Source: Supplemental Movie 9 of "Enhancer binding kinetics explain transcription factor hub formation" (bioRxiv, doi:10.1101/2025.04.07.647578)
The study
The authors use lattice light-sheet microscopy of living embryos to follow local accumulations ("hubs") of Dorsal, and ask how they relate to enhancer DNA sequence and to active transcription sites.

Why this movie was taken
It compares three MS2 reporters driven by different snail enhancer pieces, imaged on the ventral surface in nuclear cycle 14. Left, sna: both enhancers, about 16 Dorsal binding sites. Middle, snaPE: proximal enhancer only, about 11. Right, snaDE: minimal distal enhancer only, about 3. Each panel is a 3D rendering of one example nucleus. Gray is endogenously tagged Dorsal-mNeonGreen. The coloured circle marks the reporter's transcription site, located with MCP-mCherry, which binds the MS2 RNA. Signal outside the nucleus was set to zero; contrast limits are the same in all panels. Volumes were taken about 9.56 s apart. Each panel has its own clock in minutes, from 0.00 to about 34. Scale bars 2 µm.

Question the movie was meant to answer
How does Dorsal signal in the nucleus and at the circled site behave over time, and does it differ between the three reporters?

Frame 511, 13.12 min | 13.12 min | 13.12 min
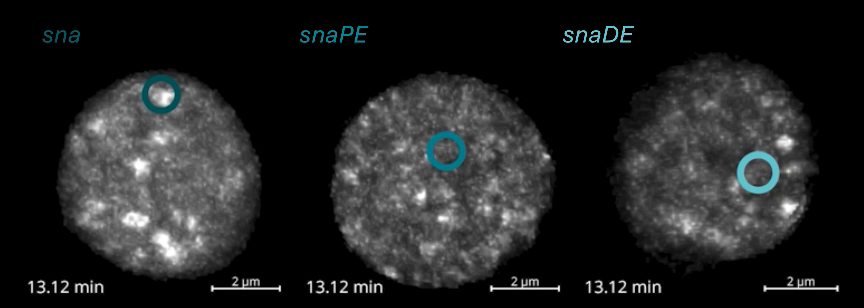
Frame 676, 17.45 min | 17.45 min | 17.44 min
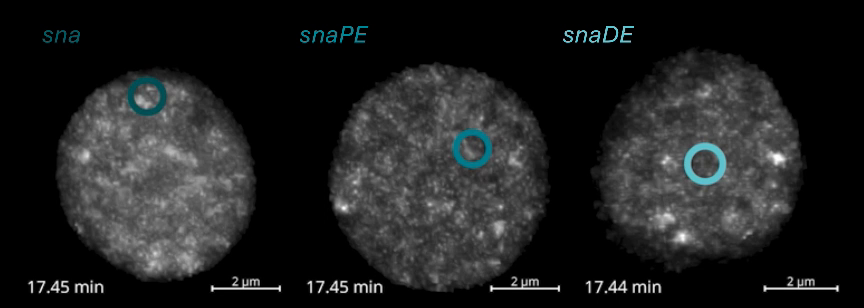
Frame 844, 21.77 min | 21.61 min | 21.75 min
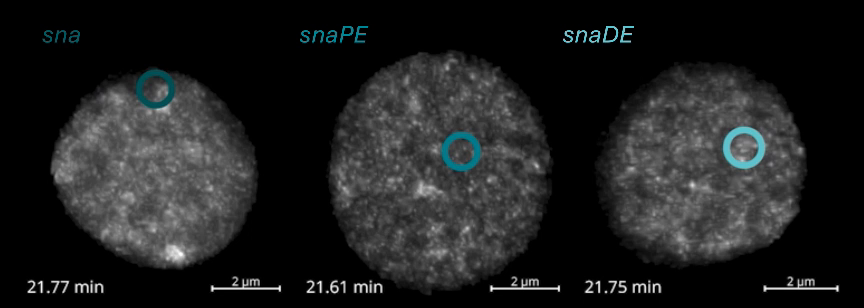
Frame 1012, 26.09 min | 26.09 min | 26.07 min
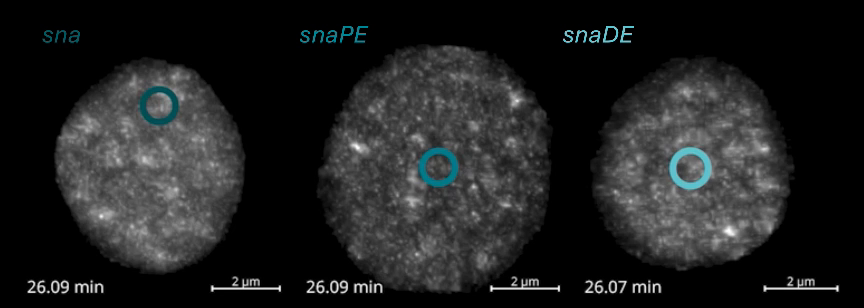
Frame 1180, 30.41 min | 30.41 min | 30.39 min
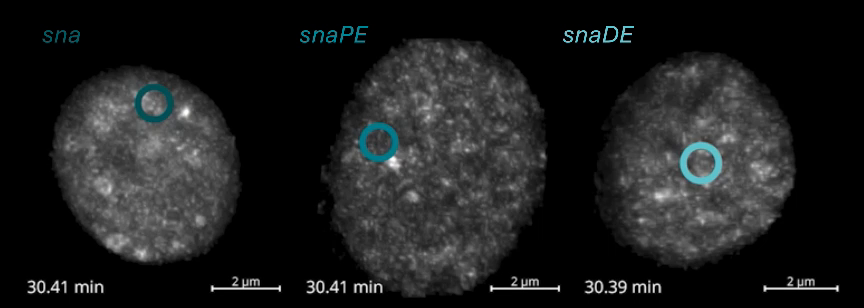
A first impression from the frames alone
A non-reporter locus in the sna nucleus recaptures Dorsal in nearly the same place for over ten minutes. Seen: a compact cluster recurs at almost the same place in most volumes from about 11.4 to 22.7 min, is very bright at 12.64, 18.41 and 22.25 min, and returns at 30.09 and 31.05 min. It matches or exceeds the reporter with about 16 sites. Most other clusters change within about 10 s, so this looks like a place with its own memory. Inference: endogenous snail, paired homologous target genes, or a dense group of Dorsal targets could do this. Its identity is not shown.

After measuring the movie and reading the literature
A second lasting Dorsal cluster beside the reporter
In one fly embryo nucleus, a bright spot of the gene regulator Dorsal that is not the labelled reporter keeps flickering at nearly the same place in the projected image for at least eleven minutes; similar lasting spots occur in other nuclei, and which gene they mark is untested.

Identity and depth could not be tested: the movies have no DNA label for this cluster and no z-data. A null for a fixed brighter side of the nucleus was also not run. What follows concerns a place in a projection.

The place is real in the one sna nucleus of Movie 9. From 11.3 to 22.8 min the strongest path averages 0.78, against at most 0.47 when each volume is randomly rotated. The cluster exceeds threshold in 86% of 72 volumes, the reporter in 51%, the best other angle in 47%. It weakens after 22.8 min but leads until 34 min. Before 11.3 min it is not unique. Its five checked peaks are at the display ceiling, so peak height cannot be compared with the reporter.

Two parts of the first reading fail. The cluster is not exceptional: other long ridges run in this nucleus and in snaPE and snaDE. And "recapture" is not shown. Brightness is nearly uncorrelated between successive volumes, which fits flicker at one place but also brief overlap of clusters at different depths.

Other movies show the same kind of ridge. In 2 of 2 sna-reporter nuclei the strongest mid-movie path is away from the reporter. In Movie 5 the second path falls on the circled reporter in 93% of volumes, so the method finds a known gene. Across Movies 5, 7 and 10, 8 of 9 nuclei have an above-null path over 1 um from the circle; one passes narrowly, and endogenous sna has one only late. The hoped-for contrasts did not come out clean: three lateral nuclei and two Zelda nuclei also exceed their nulls, by smaller margins.

The simplest explanation is a native Dorsal target. The reporters sit on chromosome III, so endogenous snail should be present unlabelled, and the paper finds about 40% long-lived events at tagged snail against 8% at the reporter. The nearest test is mixed. In Movie 7 tagged snail is within 0.6 um of the strongest path in 45% of volumes early, 40% mid and none late (frames). Snail is a candidate, at about 40%. Another target or a nuclear body, prominent for RNA polymerase II, remains open.

The paper's viewed figures plot persistence only around the label and its text restricts stable enrichment to targets. Unlabelled lasting places were not followed in the parts read. They extend known behaviour. DNA labels on snail and twist with 3D tracking would decide.

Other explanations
1. Another native target (for example twist) rather than snail: about 30%, included in the 70% above. For: several ridges per nucleus. Not separable here.
2. A nuclear body, such as the histone locus body, or another lasting chromatin feature that gathers several factors: about 12%. For: such bodies are the two brightest RNA polymerase II bodies in embryo nuclei; Zelda and lateral nuclei have ridges too. Against: no evidence here of Dorsal in it. Mid-movie path/null ratios are 1.33-1.73 in nine ventral Dorsal nuclei, 1.26-1.30 in three lateral and 1.20-1.31 in two Zelda nuclei, but this is post hoc, the gap is narrow, and a late Zelda ratio reaches 1.33.
3. Different clusters at different depths projecting together: about 10% as the whole explanation. For: no z; brightness is nearly uncorrelated between volumes. Against: compact steps, a 30-volume run, far above rotated nulls. Brief contributions are likely.
4. A fixed bright side, edge, mask or illumination artefact: about 8%, not excluded by the rotation null. For: near the rim; stray blobs at the mask edge before 10 min. Against: inside an eroded mask, compact, other angles in other nuclei.
5. Bleaching or scaling: does not explain a local ridge, since read-outs are divided by the nuclear median.

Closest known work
Nearest: PMC13651869 (opened by keyword; published version of the source): long-lived Dorsal enrichment at transgenic and endogenous snail, same stage and microscope. What is left as new: lasting places away from the label, without a gene name.
PMC12026892 (opened by keyword; version 1): long sna events of about 10 min, hubs at the sna locus persistently visible; again only at the label.
PMC13004947 (opened by keyword): RNA polymerase II clusters stay with active genes; long-lived clusters last about 7 min in cycle 14; histone locus bodies are the two brightest. Different protein.
PMC11691696 (opened by keyword): Bicoid maxima recur in confined areas with on-times of seconds in 30 s films. Same kind of recurrent place, much shorter.
PMC6307861 (opened by keyword): Zelda and Bicoid hubs are short-lived and meet active hunchback transiently; a contrast.
PMC5666676 (listing only): transient Bicoid hubs.

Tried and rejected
Fixed-position scatter: recurrence, but also a rim preference, so replaced by path linking with rotated nulls. Full-length unrestricted path: jumped between clusters near 11 min, so windows or an angular band were used. Co-rotation: near 10 min the circle moves about 40-50 degrees, the candidate only about 20, so rigid rotation is not supported in projection. Correlation with reporter intensity: weak (0.16). Zelda contrast: failed as a clean negative (paths 0.30-0.36 against nulls 0.25-0.27), and differs in protein, display and pixel size. Lateral nuclei: also exceed their nulls. Ventral-lateral ratio: post hoc, few nuclei, narrow gap. Nulls outside the main movie rest on 2-5 runs. Not run: shuffled-order or fixed-side null, 3D tracking, the remaining movies.

